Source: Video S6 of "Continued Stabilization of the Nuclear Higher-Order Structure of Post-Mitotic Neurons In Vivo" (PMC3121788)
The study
The authors compare how nuclear DNA is organised in cells of rats of different ages, mainly cortical neurons, with hepatocytes (liver cells) for comparison. They work with nucleoids: what is left after lysis in detergent and high salt, which removes histones. The naked DNA remains as supercoiled loops anchored to a protein framework, the nuclear matrix.

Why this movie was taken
It is one of a set of films applying the same halo assay to neurons and hepatocytes from newborn, 7-day, 80-day and 540-day rats. Here a nucleoid from a hepatocyte of a 7-day-old male Wistar rat is exposed on a slide to 80 µg/ml ethidium bromide. The dye fluoresces red on DNA; it also intercalates and unwinds the loops, which puts mechanical stress on the matrix. The matrix has no marker of its own. Single panel, epifluorescence. Described as real time, at the shortest possible frame interval; the matching neuron films last 30 s, but the exact timing of this one is not stated. Scale bar 5 µm (printed in the first frame).

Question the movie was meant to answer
How do the DNA and the nuclear matrix of this nucleoid respond to a high dose of ethidium bromide over time?

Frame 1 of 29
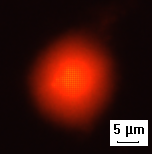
This nucleoid is a hepatocyte nucleus stripped of membranes and histones, so its naked DNA is held as loops only by their attachments to the protein nuclear matrix. In living nuclei, wrapping around nucleosomes constrains negative supercoils; once the histones are gone, those supercoils become free in each loop whose ends are anchored and whose strands are unbroken. In other nucleoid assays, rising ethidium first relaxes these supercoils, so the loops spread, and then rewinds and condenses intact loops, whereas nicked loops cannot condense (PMC1977490). In rat hepatocyte nucleoids, loops that unwind and spread also pull on the matrix they are anchored to (PMC2806039). The film therefore tests two things at once: whether the loops stay topologically closed, and whether the matrix can bear the strain they put on it.

The DNA is already stained and in a halo arrangement. The densest core, where the matrix presumably lies, is about 6 µm across; display saturation makes it look nearer 9 µm. It grades into a halo that brings the whole to about 20 by 23 µm, with a fainter fringe beyond. Two small dense knots already lie against one border of the core, so some compact DNA sits apart from the main mass before filming starts. A very faint wisp beyond the halo may be DNA that has strayed or broken loose. The matrix is unlabelled, so its condition can only be inferred from the DNA, and one frame cannot show whether the loops are spreading or retracting.

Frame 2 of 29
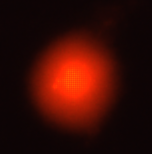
The halo DNA is spreading slightly rather than being pulled in. The nucleoid as a whole shifts by about half a micrometre, carrying core and knots with it, so one flank seems to gain about 1 µm; the real widening is only about 0.3 µm on each side. Density at the centre of the core falls by about a tenth, while the core itself keeps its size, and the knots at its border are easier to see as the DNA over them thins.

Loops wound tightly the other way by dye should draw inward, so this first step does not show the retraction that intact loops would eventually make at a high dose. The loops may still be unwinding as dye enters, or some may have lost their torsional closure, perhaps through light-induced nicks, and be relaxing outward. Slackening matrix anchorage could look similar, but the persistent core argues against general matrix collapse so far. Bleaching could dim the halo but would not widen it.

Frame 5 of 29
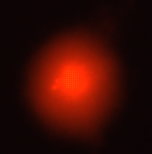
The loops keep spreading, and DNA is leaving the dense centre to feed the halo. The halo margin advances by about 0.5 µm on most sides and by 1 µm or more on the flank below the knots. The centre of the core loses nearly a fifth of its density, yet its border stays about 6 µm across; only the saturated patch inside it shrinks. The core is therefore being depleted rather than contracting. The knots resolve into two separate bodies as surrounding DNA thins, and they hold nearly the same place.

Persistent expansion makes tight rewinding of closed loops less likely to dominate. Loops may still be unwinding as dye enters, may be losing torsional closure through nicking, or may be slipping from a matrix that is starting to yield; core depletion keeps that last option open. The knots are probably DNA still held compactly, perhaps on resistant matrix fragments. The core remains one body, so there is no outright disintegration.

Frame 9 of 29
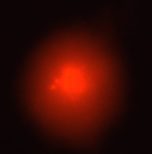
The loops go on unfolding outward, and the core keeps giving up DNA without breaking apart. The halo advances by about 0.5 µm on its slower sides and by 1 µm or more on the side bearing the knots, so the expansion is lopsided. The core's central density falls by a further eighth or so, while its border stays in place and still encloses about 6 µm. Its outline is irregular rather than round.

The two knots shift by no more than about a quarter of a micrometre and stand further clear of the core as the DNA between them thins. A matrix that was contracting as a whole should have drawn attached knots inward and narrowed the core; neither happens, so loss of DNA from a framework of roughly constant size fits better.

There is still no retraction, which suggests loops that are unwinding, nicked, or released by failing anchors. The slow, continuous spread suggests that anchorage, if it is failing, is yielding bit by bit rather than rupturing suddenly. Uneven spreading could mean that loops are held less firmly on the knot side, or that the DNA meets less resistance from the slide there.

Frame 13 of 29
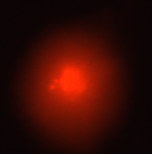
The nucleoid is still loosening, but more slowly: its loops creep outward while the core loses less DNA than before. The faint halo margin gains 0.6 µm to just over 1 µm on the knot side and only 0.1–0.4 µm opposite, and the DNA just around the core thins further. The core keeps its size of about 6 µm and stays a single body, with under a tenth of its central density lost. Its border away from the knots becomes uneven, with small dense spots emerging as surrounding DNA thins, so the remaining DNA is probably held unevenly. Bleaching may contribute a little to the dimming.

The two knots now drift outward by about 0.2 µm, in small steps, while the neighbouring core edge hardly moves or recedes slightly. They are therefore not rigidly fixed to the core. Probably the expanding DNA carries them along, or the matrix linking them to the core is stretching or has already parted. That modestly strengthens the case for yielding anchorage, although nicked loops spreading from a largely intact matrix remain possible. Retraction by closed, rewound loops is still not apparent.

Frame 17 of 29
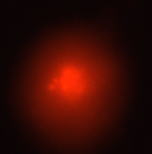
The core continues to lose DNA density, a little faster on the side away from the knots, while the knot side keeps the densest DNA. The total loss over the interval is only about a twentieth. As the overlying DNA thins, the small dense spots along the far border remain in place, so the DNA left in the core is probably gathered into patches that resist unfolding rather than spread evenly.

The halo creeps outward by roughly half a micrometre, mainly on the knot side, and thins overall, with bleaching probably contributing. Both knots drift outward by about another 0.15 µm, while the core's dense patches beside them do not follow, so the gap between knots and core is still opening slowly. That adds a little to the case that the knots' link to the core is weak, stretched or broken. Loops still do not retract, and the core remains one irregular body, so gradual, patchy loosening fits better than abrupt matrix rupture during the film; nicked loops leaving a largely intact matrix remain possible.

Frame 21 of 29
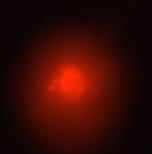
The nucleoid is approaching a plateau: its loops remain extended, with only a few tenths of a micrometre of further spread, most of it on the knot side, and the core keeps its size. The DNA in and near the core continues to thin slightly, and bleaching may account for part of that.

The dense patches in the core persist and become clearer: a bright band runs along the border facing the knots and separate patches lie along the far border, with less DNA between them. Remaining DNA is therefore unevenly held, perhaps at the more firmly anchored parts of the matrix. The core's outline stays irregular.

The two knots dim slightly but hold their places beside the core to within about 0.05 µm, so the link between them is not visibly stretching over this interval. Loops that have largely relaxed around a surviving anchor would fit this slowdown, as would a matrix that has yielded partway and then stabilised. Closed loops still do not retract, and the core does not break up further.

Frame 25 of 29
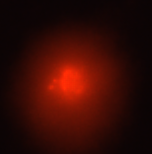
The nucleoid is close to its plateau: its loops stay extended, with at most 0.1–0.2 µm of further spread on most sides, and the core remains a single irregular body of the same size. The core dims by only a few per cent, leaving it a little more mottled, with the densest DNA still on the knot side. Bleaching could account for much of this, so it is not clear evidence of further DNA loss.

The two knots drift outward by about 0.1 µm, near the limit of what can be measured, and remain separate from the core. Any yielding of their link is now very slow. The near-stability fits loops that have largely relaxed around residual anchors, and fits equally well a matrix that yielded partly and then settled. The extended loops also still show no rewinding, so most are probably open or only weakly strained.

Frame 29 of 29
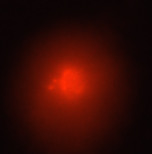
The nucleoid holds its near-plateau to the end of the film: its loops stay extended with little or no measurable spreading and no retraction, and the core remains one irregular body about 6 µm across. The two knots keep their places beside it. The core dims a few per cent more, and its patches stay where they were, so bleaching explains the change about as well as DNA loss does.

Over the whole film, the core kept its width but lost about two fifths of its central density while the halo expanded, mostly early and mostly on the knot side, and then both changes slowed. Some of the matrix therefore probably survives as a residual anchor. The core's ragged outline, its patchy DNA and two knots that moved slowly away from it suggest a matrix that is cracked or loosened rather than whole, partly so before the first frame. Loops relaxed by nicks on a misshapen but largely intact matrix could look similar; a matrix marker and a test for strand breaks would be needed to separate these.

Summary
A nucleoid is naked DNA whose loops are held by a protein nuclear matrix. Ethidium unwinds the helix; if loops are closed, a high dose should relax their supercoils, then rewind them the opposite way and pull them inward. Here the loops spread instead. Exact timing is not given, so frames serve as the clock.

From frames 1 to 13 the faint outer halo widened from about 23–24 to 28 µm, then crept to about 30 µm by frame 29. It spread unevenly: from frame 2 on, about 5 µm on the flank below the knots but only about 1 µm on the opposite side. The core stayed about 6 µm wide; the larger dense centre seen early is display saturation. Its central density fell by about two fifths, fast at first and then slowly, exposing an irregular, patchy body. Two compact DNA knots, present from the start, drifted about 0.8 µm outward after frame 5, about 0.3 µm of it after frame 13, while the core border beside them did not follow. The end state is a near-plateau.

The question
The movie answers it partly. For DNA the answer is clear: loops spread outward and never visibly retract, then almost stop. For the matrix the answer is indirect, but partial failure fits best. Under the same dye dose, the newborn hepatocyte nucleoid in its companion film dissolves into a nearly even cloud, whereas 80- and 540-day hepatocyte nucleoids keep smooth, round cores. This one lies between: a core survives, but ragged and with two separate knots. Earlier work reported complete matrix disintegration in newborn, severe fracturing in 7-day and undisturbed frameworks in older hepatocytes (PMC2806039). Fracture is not seen happening; the ragged core and knots are there from the first frames, so breakage may have come earlier. Bleaching is probably a minor part of the core's dimming, since a stable 7-day neuron core lost only about a tenth over a similar number of frames. The halo reaches the field's edge by about frame 8, so its full size is unknown.

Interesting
1. The two knots stay compact while DNA around them disperses and slowly part from the core. They could be heterochromatin or DNA on broken-off matrix pieces. Their persistence and drift are clear; their identity is a guess. Satellite or ribosomal DNA FISH, with lamin or matrix-protein staining, would test it.

2. Spreading is fast, then slows. Loops may unwind or lose torsional closure early and then reach full extension. Light used to image ethidium-stained halos breaks both single and double strands, and can release loop DNA within a minute (PMC5526987). The slowing is fairly certain, its cause is not. The 80-day hepatocyte halo also grows, from about 25 to 30 µm at a slightly brighter contour, around an intact core, so halo growth alone does not show matrix failure. Varying light dose, delaying illumination and comparing deliberately nicked nucleoids would separate dye from light effects.

3. Spreading is lopsided, and denser DNA remains on the core border facing the knots. Anchorage may differ between matrix regions, or the slide may resist spreading unevenly. Confidence is low in one nucleoid. Confocal stacks with a matrix label, and repeats in many nucleoids, would show whether the pattern is real.

